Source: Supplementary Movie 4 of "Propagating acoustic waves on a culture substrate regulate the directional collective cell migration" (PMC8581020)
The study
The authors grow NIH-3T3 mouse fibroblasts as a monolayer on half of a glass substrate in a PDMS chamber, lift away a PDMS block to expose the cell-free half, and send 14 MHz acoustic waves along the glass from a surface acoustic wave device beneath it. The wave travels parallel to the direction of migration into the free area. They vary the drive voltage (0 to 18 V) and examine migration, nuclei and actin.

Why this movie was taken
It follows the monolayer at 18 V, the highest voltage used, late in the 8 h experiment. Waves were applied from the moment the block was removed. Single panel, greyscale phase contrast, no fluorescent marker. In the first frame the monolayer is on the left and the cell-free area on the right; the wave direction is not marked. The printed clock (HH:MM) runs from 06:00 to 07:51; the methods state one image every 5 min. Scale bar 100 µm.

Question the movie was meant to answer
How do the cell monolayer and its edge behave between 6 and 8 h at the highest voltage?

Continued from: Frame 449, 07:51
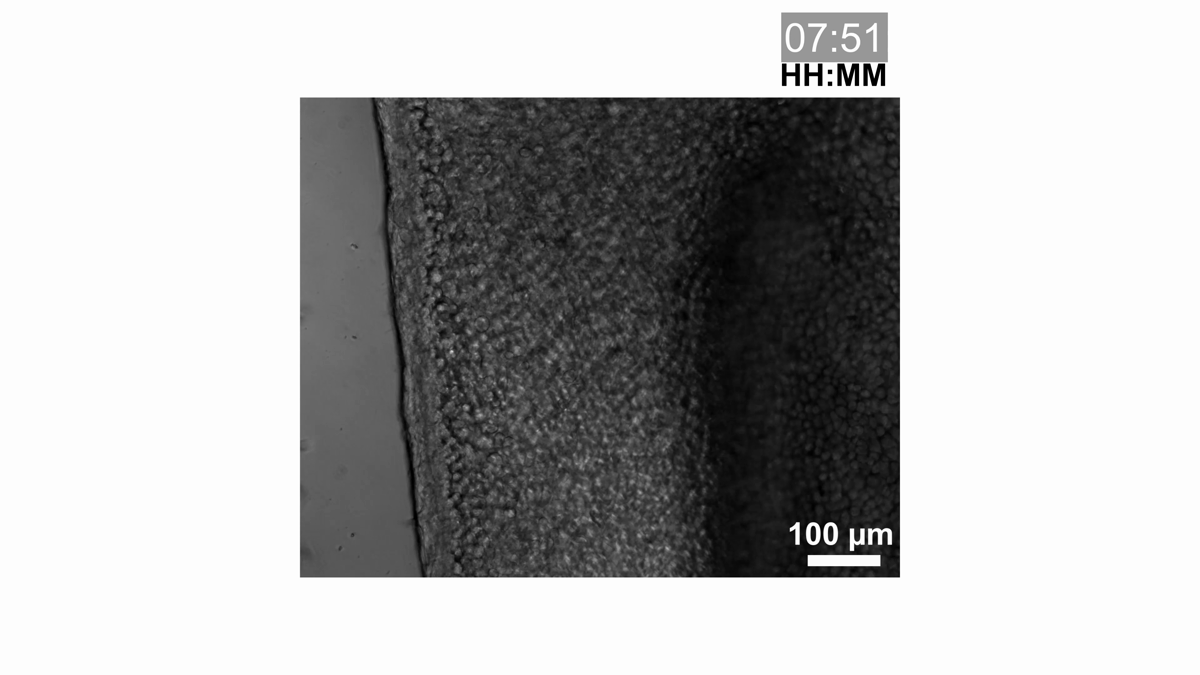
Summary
A migrating fibroblast needs protrusion, integrin grip and rear release; myosin II tension also loads its neighbours and substrate. From 06:00 to 06:51 the NIH-3T3 sheet stayed spread and its polarised edge cells attached. One fringe cell extended its tip about 19 µm by 06:43 and then stopped, while the front as a whole gained at most a few micrometres. The dark zone present at the rear by 06:51 was probably the first lifting tissue. By 07:00 its border had advanced about 130 µm, and by 07:08 small, rounded, crowded cells lay over rear cells that still held the glass. The flap passed over the old front by 07:17 and over the isolated far cells around 07:27, much too fast for crawling. Old sheet and fringe cells could still be made out beneath it in their places. By 07:34 a rear strip 90–150 µm wide was nearly bare behind a smooth margin, which moved only another 17 µm or so by 07:51. Substrate adhesion probably failed before cohesion between cells and matrix, so stored tension shortened the freed tissue, while folding and flow, possibly acoustic streaming, carried it forward. New images come only every eight to nine minutes, so the pace within each step is unknown.

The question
The movie clearly answers how the layer behaves in this 18 V field: the edge nearly stalls, then the monolayer peels from the rear and folds across the free area as connected tissue. The 06:00 and 06:35 frames show the nearly stationary front, 07:08 the peeling rear, 07:27 tissue passing over still-attached cells, and 07:51 the cleared strip and compacted flap. The later cover of the gap is therefore not wound closure by migration. The paper's Movie 3 gives some comparison. Its 0 V and 4 V sheets stay attached to nearly 8 h and their edges advance, most at 4 V. Its 18 V field extends a fringe roughly 35–50 µm, most of it by about 5 h, and also stays attached. Peeling by 07:17 is therefore not inevitable at 18 V, and one field per condition cannot separate waves, heating, streaming and crowding.

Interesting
Most edge cells were nearly stalled before visible collapse, although some remained polarised and one was still protruding until 06:43. Slowed adhesion turnover could explain this; the slow front is fairly certain, the mechanism a guess. Paxillin-GFP turnover and traction imaging from 0 h, with a heat-matched control, would test it.

Detachment was first seen at the crowded rear, while edge and isolated cells still held. Dense NIH-3T3 sheets without any waves also peel spontaneously from their edges, in 5–25 min and pausing where cells stay pinned, and they shrink even with actin drugs or a ROCK inhibitor (PMC13274700). Waves may thus only trigger or hasten a failure that crowding prepares, and active myosin may not be essential. Uneven wave intensity or temperature, or a start outside the field, could also set the site. I am moderately confident of the order. Varying density, with unexposed and heat-matched dishes, and mapping the wave and temperature fields would separate these.

The sheet stayed whole although fibroblast junctions are usually considered weak. Deposited matrix such as fibronectin may bind it, alongside N-cadherin; collagen was scarce in the spontaneously peeling sheets. Cohesion is clear, its basis unknown; fibronectin staining and N-cadherin blocking could identify it. Those peeled sheets regrew when replated, so the rounded cells here may be alive and simply unspread; viability dyes and replating would show it.

